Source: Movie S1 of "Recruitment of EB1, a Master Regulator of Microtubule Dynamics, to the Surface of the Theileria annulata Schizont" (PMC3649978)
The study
The authors ask how the T. annulata schizont, a multinucleated parasite stage lying free in the cytoplasm of the bovine cell it transforms, interacts with host microtubules. They look at proteins associated with microtubule plus ends, using tagged proteins, fixed-cell staining, pull-downs and live imaging.

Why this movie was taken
It is a live counterpart to images of fixed cells, to check distributions without fixation. A TaC12 cell (T. annulata-infected bovine macrophage line) transiently expresses mouse EB1 tagged with GFP. EB1 is known from other cells as a protein that binds growing microtubule ends. The single greyscale panel shows GFP fluorescence only; there is no separate parasite, DNA or tubulin marker. Wide-field microscopy, 60x objective. The methods give one frame every 2 s for 2 min, but this file has 29 frames, so its exact timing is unsure. No clock or scale bar is printed.

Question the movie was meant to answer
Where is EB1-GFP found in a living infected cell, and does its signal move or change over time?

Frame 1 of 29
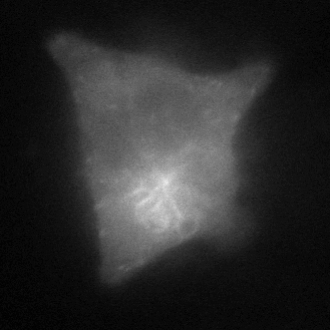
This infected macrophage carries a schizont directly in its cytoplasm, without an enclosing vacuole, so the parasite surface can meet host microtubules. Earlier work shows that the schizont uses this contact to ride the host spindle and be shared between daughter cells. EB1 normally cycles between a soluble pool and growing microtubule plus ends, where it recognises the freshly added, GTP-cap-related lattice. Each molecule stays only briefly, so a growing end appears as a comet that moves while its EB1 is constantly replaced. The movie tests whether all EB1-GFP behaves this way, or whether some is held elsewhere, perhaps at the parasite.

The cell appears to be in interphase, spread with drawn-out corners and no spindle. Much EB1-GFP is soluble, filling the cytoplasm as haze; a dimmer region in the opposite half is probably the nucleus. Short flecks near the cell margins are candidate plus ends. EB1 is most concentrated at a bright focus, probably the centrosome, and in an adjoining patch of streaks and curved outlines. That patch could be EB1 on the schizont surface, but dense microtubules near the centrosome, or lattice coated by overexpressed EB1, could contribute. Without a parasite marker, and from one frame, neither identity nor movement can be settled.

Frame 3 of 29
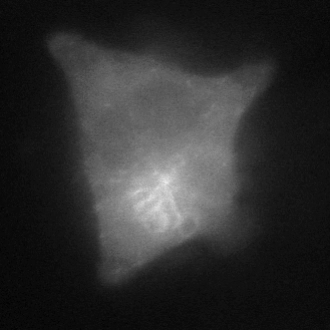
EB1-GFP is already showing two behaviours. Away from the centre it rides growing plus ends: one bright fleck advances along the margin toward a far corner in each of these frames, keeping pace and heading away from the bright focus, and fainter flecks near the nucleus also shift outward. Other flecks, including those in the lower corner, fade while new ones appear in the cytoplasm beside the patch, which fits ends that stop growing and shed EB1, although some may simply leave focus.

The bright focus stays put with streaks converging on it, which strengthens the centrosome reading. The adjoining patch also keeps its pattern of strands, dim gaps and the rounded outline at its edge, with only modest changes in brightness. EB1 on growing ends in other cells exchanges with a half-life of about 0.24 s (PMC4791250), so a pattern that lasts probably reflects a stable set of binding sites rather than trapped molecules. A schizont surface could provide them, or stable microtubules beside it; a dense array of growing ends alone should look less fixed.

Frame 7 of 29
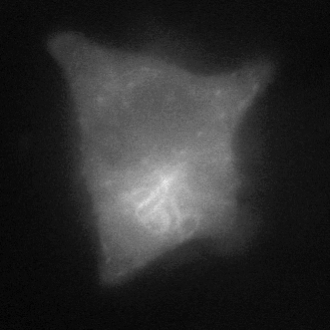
EB1-GFP is now marking individual growing plus ends more clearly. By the last two frames, distinct flecks stand out around the probable nucleus and toward the far corner. One of them, in the cytoplasm between nucleus and margin, shifts in small steps away from the bright focus, and two neighbours make similar outward shifts while the focus stays put. This fits microtubules growing outward from a centrosome, and the margin fleck also keeps creeping toward its corner.

In the patch, binding is rearranged within a persistent framework. One streak strengthens into a nearly continuous line from the focus to the patch's edge, where it meets a curved outline, while the streak beside it fades in its outer part. That line is longer than the isolated flecks, so it is probably several ends on a shared track, or EB1 along a microtubule bundle, perhaps running over the schizont. The rounded outline at the edge persists, still consistent with a parasite surface but not proof of one.

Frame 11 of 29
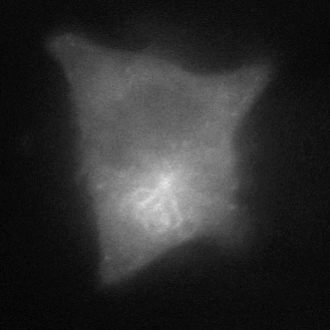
EB1-GFP is following a microtubule's growth away from the bright focus. The fleck between the probable nucleus and the margin continues its outward steps, looks elongated along its path at frames 9 and 10, and is fainter but still advancing at frame 11. This steady advance strengthens the reading of a plus end growing from a centrosomal array. On the opposite side of the cell a bright fleck appears near the side margin at frame 10 and also steps outward, so ends are growing away from the focus in more than one direction. Several other flecks around the nucleus are lost, although focus drift or bleaching may account for some fading.

The patch behaves differently: its strands, dim gaps and outlines all stay where they were. The line from the focus dims slightly without a clear break, and the strand on the patch's other side brightens around frame 9, then softens. The rounded outline at the edge looks a little weaker but its dim interior remains. EB1 is therefore being redistributed along fixed strands, as expected if it repeatedly loads onto stable microtubules or a schizont surface there.

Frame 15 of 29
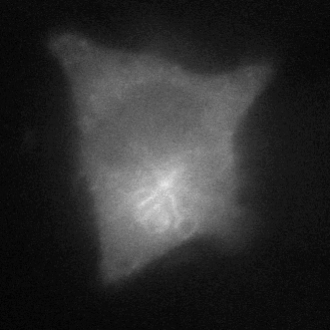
EB1-GFP is reloading strands of the patch it had partly vacated, which favours persistent tracks. At frames 13 and 14 the first line is separated from the bright focus by a dim gap, then is joined to it again by the current frame; the gap is small, so noise may exaggerate it. The clearer change is on the patch's other side, where a strand present from the start brightens next to the focus and along its middle, until it stands out as a bent line running toward the patch's edge. New plus ends growing along an existing microtubule or bundle would do this, as would EB1 binding the lattice when overexpressed.

The rounded outline at that edge keeps its dim interior throughout. Microtubules curving around a schizont, or EB1 on its surface, could explain both bend and outline, but this remains a guess.

Outside the patch, the bright fleck near one side margin reaches the cell edge and slows there, still holding EB1, while one at the opposite margin edges outward and disappears. Others appear toward the far corners, so peripheral ends still turn over while the focus holds its place.

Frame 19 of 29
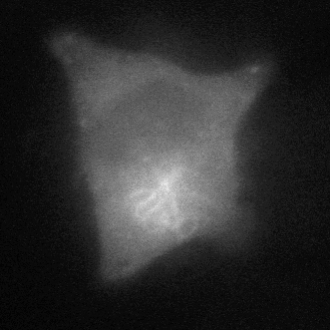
EB1-GFP is again redistributed within the patch while the framework stays. A second streak beside the first becomes clear along its length, so that two nearly parallel lines run outward at frames 17 and 18, and by the current frame the bend where the first line turns along the patch's flank is at its brightest. The bent line on the opposite side blurs. The round outline near the cell margin keeps a dim interior, so EB1 lies around something that excludes it. Repeated curves of this kind suit EB1 following the contours of a lobed schizont better than straight centrosomal microtubules alone, but microtubules bending around an organelle could look similar.

In one far corner, EB1 brightens from faint flecks into a distinct spot that creeps toward the tip, more slowly than the comet seen earlier. A second spot appears at a side margin and stays almost still over frames 17 to 19. A single plus end that stopped growing should lose its EB1 quickly, so these are probably ends growing slowly against the cell edge, or several ends arriving at the same place, though a change of focus could add brightness.

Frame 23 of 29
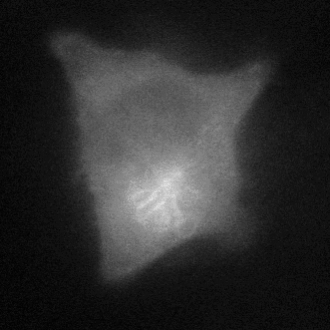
EB1-GFP continues to reload the same strands of the patch, and the two neighbouring lines now run straight and nearly parallel. The first breaks near the bright focus and then re-forms, while the second fades and brightens again as a shorter segment. New ends growing along persistent microtubules would explain this, though lattice binding remains possible. The bend at the patch's flank is less sharp and the round outline near the margin is fainter, yet both stay in place. The arrangement of strands around dim gaps is still the one seen at the start, so the case for EB1 on a lasting surface or on stable microtubules holds.

The focus becomes less compact as EB1 extends farther from it on the side away from the patch, toward the nuclear region. Ends leaving a centrosome on that side could do this. Between nucleus and margin, flecks again step outward, one of them along the margin, so plus ends are still growing from the array.

In the far corner, the bright spot holds nearly still and then largely fades. At one side margin EB1 brightens again at the place where an earlier fleck had stopped. Both suit ends that reach the edge, stall and lose EB1, with later ends arriving at the same site.

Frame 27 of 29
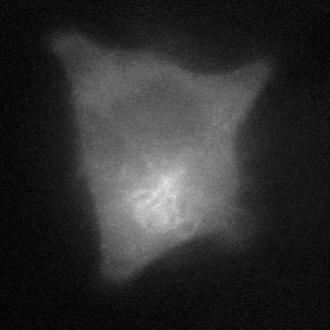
EB1-GFP loses its sharpest alignment in the patch without leaving it, so the region keeps binding EB1 while individual lines come and go. The second of the two parallel lines fades first. The first then shortens and dims, and by the current frame a short segment of the second has returned beside it. Successive plus ends growing over persistent microtubules could produce this, but the image is also grainier than at the start, as expected if bleaching is hidden by display scaling, so not every loss is biological.

The focus becomes compact again, extends briefly toward the nuclear side, then shortens. Its extension is therefore transient, as expected if ends leave a centrosome in bursts. Farther out, a fleck moving along the margin toward the far corner can be followed across these frames, and fainter ones step outward between nucleus and margin, so outward growth continues although it is harder to see.

Near the margin, the round outline with a dim interior sharpens in its old place. That suits a lasting object that excludes EB1, perhaps a schizont lobe, but an organelle remains possible. The far-corner spot is gone by frame 25 and does not return, consistent with temporary EB1 binding there.

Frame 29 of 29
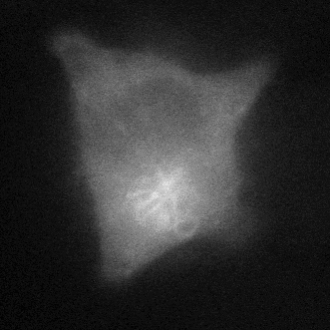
EB1-GFP ends the movie as it began: held on the same strands in the patch while comets turn over around it. The first line becomes continuous from the patch to the focus, then breaks again, leaving a bright segment partway along and a shorter parallel one beside it, so the softening at frame 27 was not a lasting loss. The fleck moving along one margin brightens as it continues toward the far corner, while new flecks beside the probable nucleus and in the lower corner are seen too briefly to track.

The round outline near the margin closes into a nearly complete ring with a dim interior. EB1 around a schizont lobe would look like this, but so would soluble EB1 or microtubules around a vesicle, and better focus may explain the sharper ring.

Overall, EB1 shows two states: plus ends that grow outward from the focus on many sides, and a patch whose strands and lobes hold their pattern while their brightness changes. Later work describes EB1 bound at the schizont surface through the parasite protein p104, and a schizont usually oriented toward the host centrosome (PMC5566832). The patch is therefore most probably the schizont, but without a parasite marker, stable microtubules near the centrosome cannot be excluded.

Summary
EB1 exchanges between a soluble cytoplasmic pool and growing microtubule plus ends, so its moving binding sites show where microtubules are growing. In this infected interphase macrophage, EB1-GFP is concentrated from frame 1 at a focus, probably the centrosome, and in an adjoining patch of strands, curves and dim gaps that probably overlies the schizont. From the first frames to the last, flecks step outward from the focus on many sides, as expected for plus ends growing from a centrosomal array; the clearest crosses the cytoplasm between the probable nucleus and the margin at about frames 4–13, and another moves along the margin at about frames 19–29. The patch behaves differently. Its pattern stays in place throughout, while the brightness of single strands changes: one line is most continuous at frame 7, a bent strand brightens by frame 15, and two nearly parallel lines stand out at frames 17–18 and 23, soften by frame 27 and partly reload by frame 29. Binding therefore turns over on a lasting framework, probably the parasite surface, stable microtubules beside it, or both. Flecks are harder to see late on, probably because bleaching lowers the signal relative to noise. At 2 s per frame the movie would last about 56 s, but its timing is uncertain.

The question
The movie answers most of the question. EB1-GFP is found in the cytoplasm, at a probable centrosome, on moving flecks in the cytoplasm and along the margins, and most strongly in the focus and the patch beside it (frames 1, 7, 29). Its signal does move and change: flecks travel outward throughout the movie, with far fewer inward tracks, and some slow or stall at the margins and fade. The patch stays in place and keeps its pattern while its strands brighten and dim (frames 7, 15, 18, 23, 27, 29). The movie itself does not show that the patch is on the schizont, because there is no parasite or tubulin marker. Other work supports that reading: EB1 binds the schizont surface protein p104, and the schizont usually lies oriented toward the host centrosome (PMC5566832). Stable centrosomal microtubules, or lattice binding by overexpressed EB1, remain possible.

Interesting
1. The patch holds its pattern while EB1 on growing ends in other cells exchanges with a half-life of about 0.24 s (PMC4791250). Fixed sites on the parasite or on stable microtubules may keep rebinding EB1. I am confident that the pattern lasts and that some strands change brightness, but not of the cause; single-frame breaks in the lines are close to noise. Bleaching recovery on the patch and on comets, with labelled tubulin and low EB1 expression, would compare the two kinds of binding, and nocodazole would show whether the patch needs microtubules.

2. A round outline with a dim interior lies near the margin throughout, faintest near frames 22–23 and nearly a complete ring at frame 29. In the same paper's Movie S3, the schizont marked by the authors appears as dim lobes crossed by labelled strands, so this could be a schizont lobe; a vesicle that excludes EB1 is also possible. I am confident that the object persists, but unsure of its identity. A parasite-surface marker, a membrane dye and z-stacks would test this.

3. EB1 lingers at a few sites on the cell edge. A far-corner spot creeps toward the tip from frame 16, holds still and is gone by frame 25. At one side margin a fleck arrives by about frame 15, dims, and EB1 brightens again at the same place at frames 20–22. Several ends may arrive at and stall on the same sites. My confidence is moderate, since there are few events and focus could contribute. TIRF imaging of many margins, with an adhesion marker, would test whether such sites capture microtubules.

